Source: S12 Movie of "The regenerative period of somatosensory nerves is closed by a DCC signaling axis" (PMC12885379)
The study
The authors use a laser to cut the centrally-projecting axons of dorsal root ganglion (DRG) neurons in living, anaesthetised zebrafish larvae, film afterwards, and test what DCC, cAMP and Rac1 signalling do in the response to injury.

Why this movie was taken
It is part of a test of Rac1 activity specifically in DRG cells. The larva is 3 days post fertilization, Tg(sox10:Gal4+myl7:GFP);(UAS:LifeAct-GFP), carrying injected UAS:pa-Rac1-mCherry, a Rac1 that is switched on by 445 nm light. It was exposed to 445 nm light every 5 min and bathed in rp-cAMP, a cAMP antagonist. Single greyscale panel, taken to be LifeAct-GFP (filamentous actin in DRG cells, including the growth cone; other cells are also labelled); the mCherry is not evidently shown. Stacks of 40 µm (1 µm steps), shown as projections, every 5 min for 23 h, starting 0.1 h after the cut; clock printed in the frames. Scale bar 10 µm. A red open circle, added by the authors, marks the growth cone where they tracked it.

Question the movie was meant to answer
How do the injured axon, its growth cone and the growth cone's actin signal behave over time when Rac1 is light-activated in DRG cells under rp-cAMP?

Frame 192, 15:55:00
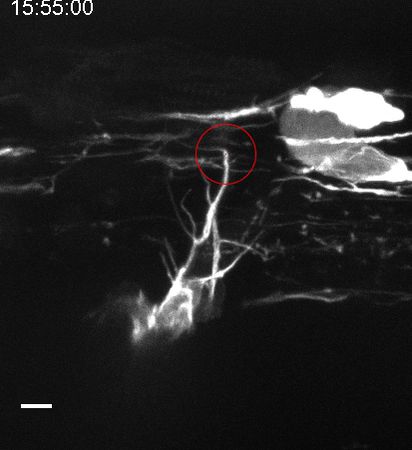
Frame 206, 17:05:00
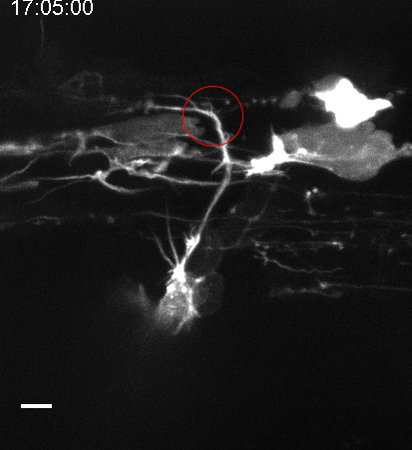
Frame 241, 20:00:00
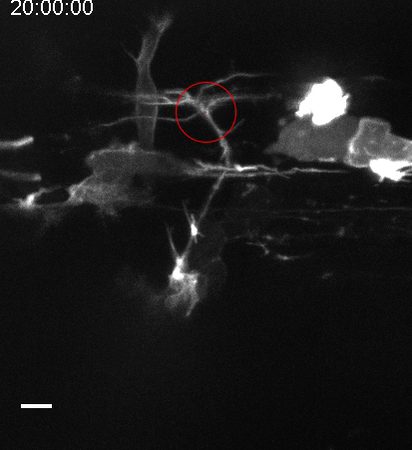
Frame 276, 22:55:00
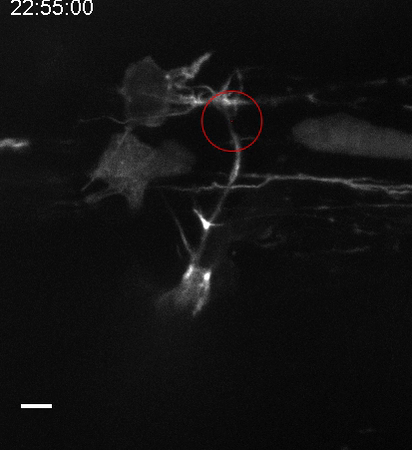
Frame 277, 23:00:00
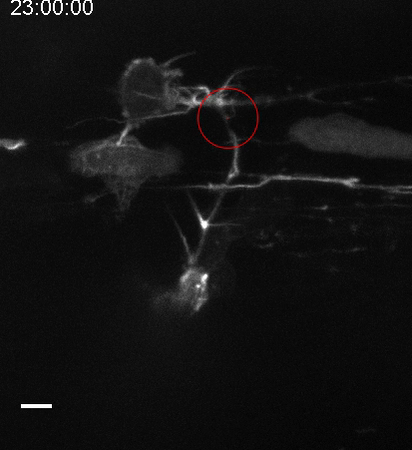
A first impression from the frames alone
A ganglion-associated cell extends a very long dorsal process, then rapidly moves its body to the axon's arbor and stops there. Seen: at 19:00 a narrow cell body touches the ganglion and bears a straight process reaching above the arbor, forked by 19:40. By 20:00 the body lies at arbor level, roughly 45 µm away, with most of the displacement in about half an hour. By 21:00 it has rounded up with surface knobs beside the axon's hub and sends processes to it, and it is still there at 23:00. Its path is parallel to the axon but separate from it. Established knowledge: DRGs in zebrafish host sox10-positive glia and pigment-cell progenitors that can migrate. Inference: a long leading process followed by fast body movement suggests guided nuclear translocation rather than random crawling. The stop at the hub suggests a local cue. It may be an injury-activated glial cell, a pigment progenitor, or a cell driven by its own pa-Rac1. If it entered the cord, it would be a peripheral cell crossing the boundary during regeneration.

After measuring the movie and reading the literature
Cell shoots upward to the regrowing axon's arbor
In one larva, about 19 hours after a sensory nerve root was cut, one cell lying against the ganglion in the image grew a long forked arm, moved its body about 40 µm along it in about half an hour, and stayed among the regrown axon's branches; what kind of cell it is, and why it moved, could not be tested.

What could not be tested comes first: the cell's identity, its depth relative to the cord, and any effect of the cut, the arbor or activated Rac1. No marker, z-stack or uninjured LifeAct movie is available. The claim is one cell in one of five LifeAct movies.

The movement itself is real. About 18 h after the cut, a thin process lies along the ganglion's flank and a dim spindle-shaped body fills in beside it. By 19:00 the cell carries a straight process past the regrown axon's arbor, forked from 19:05. The rear comes free of the ganglion at 19:30. It rounds off, crosses a second sox10+ cell in projection, and by 20:05 the whole body is at arbor level. The centre moves about 124 px, or 40 µm; the rear travels about 37 µm in 35 min, most of it in the last 15. Registration drift is about 7 px over the closing section and no frames repeat. An automatic profile agrees at f235, f237-238 and f240-242 but fails where other processes cross.

Three parts of the first reading need trimming. Origin inside the ganglion is only apparent in a projection. "Sends processes to the hub" is clear only in the last 20 min, since most lines joining body and hub are axon branches already there. "Stops" covers 2.9 h, ended by the end of filming, during which the cell blebs and sends a forked arm away from the hub.

None of S3, S4, S5 or S11 shows a body going from ganglion to arbor, at coarse sampling. In S5 a cord-level cell moves its body along a process, but slowly and ventrally, so it is a match in manner only. Nuclei in S2 only creep.

The source paper already reports that DRG glia shift dorsally at 3 dpf whether or not the axon is cut, on a scale of about 10 µm. That weakens "injury-activated". Nearest is work from the same laboratory with the same reporter: oligodendrocyte precursors touch the entry zone hours after the axon enters, then go dorsally (mean 17 µm) and halt on DRG axons. An OPC is my leading reading at about 45%; a DRG glial cell is about 25%, a pigment or crest progenitor about 20%. Distance, peak speed, the fork tips about 20 µm above the labelled fibres and the blebbing all count against an ordinary OPC.

What remains is a vivid single example, longer and faster than published averages, not described in the parts of the paper read. It cannot show peripheral cells crossing into the cord.

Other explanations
1. DRG glia (satellite cell or Schwann-cell precursor) migrating to the DREZ, about 25%. FOR: starts against the ganglion; the source paper shows DRG glial nuclei moving dorsally at 3 dpf with or without axotomy. AGAINST: their position averages about 10.9 µm above the DRG and the total movement plotted is about 8 µm, against about 40 µm here; S2 nuclei only creep; the path is beside, not along, the axon.

2. Pigment-cell or other neural-crest progenitor passing over the outside of the cord, about 20%. FOR: fork tips beyond the labelled fibre tract, blebbing, later exploratory arms. AGAINST: it stays over the arbor; no marker. The nerve-associated pigment precursors found in the search (PMC3098192, PMC3098193) are described for post-embryonic stages.

3. Some other sox10+ cell, about 10%.

4. As a contributing cause for any of these: the cell's own pa-Rac1 under 445 nm light, about 10%, untested. FOR: exposed injected larva, mosaic expression; the event is seen in the one exposed pa-Rac1 movie and in 0 of 4 others, which cannot be told from chance with one movie. AGAINST: light was given throughout, yet the cell moved only at 19.5 h; mCherry is not shown.

5. A different cell coming into focus, or a projection splice, under 3%. Excluded for the jump by frame-by-frame continuity. Arrival from another depth before frame 218 is not excluded.

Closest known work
PMC9207214 (opened, passages): nearest. SAME: sox10:Gal4;LifeAct cells contact the DREZ, go dorsally and halt on DRG axons; need axon entry; start earlier after a cord breach. DIFFERS: development (48-96 hpf), mean 17.10 µm after contact, slower. LEFT AS NEW, if the cell is an OPC: one longer, faster example after axotomy and regrowth, with rp-cAMP and pa-Rac1.

PMC12885379 (opened, source paper): DRG glia shift dorsally at 3 dpf independent of injury. DIFFERS: about 10 µm scale, nuclei only.

PMC6362287 (opened, passages): DRG-associated glia reach the DREZ about 146 min after the pioneer axon. DIFFERS: first development, glia travel on the axon.

PMC5397050 (opened, passages): DRG glia navigate to the DREZ with pioneer axons and ensheath them. DIFFERS: along the axon, embryonic.

PMC6098834 (not opened; abstract only): DRG ensheathing cells remodel dynamically in development and injury.

PMC3098192 and PMC3098193 (not opened; abstracts only): nerve-associated precursors of adult pigment cells. DIFFERS: later stages.

PMC4181976 (not opened; abstract only): OPC processes probe the CNS/PNS boundary at the motor exit point and retract.

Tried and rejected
- Automatic segmentation of the moving body by opening and labelling: merged with crossing axons and neighbouring cells, so not used.
- Column kymograph: shows the lower end leaving, but a second cell overlaps at y 150-205; used only as support.
- Row-width profile: usable at f235, f237, f238 and f240-242; contaminated at several other frames.
- The idea that the body at 20:00 is another cell: rejected by frame-by-frame views.
- A matching cell in S11: a right-hand sox10+ cell has processes reaching the ganglion, but no body translocation from ganglion to arbor was seen, so not counted.
- S5 as a repeat of the event: rejected on direction and speed; kept only as the same manner of movement.

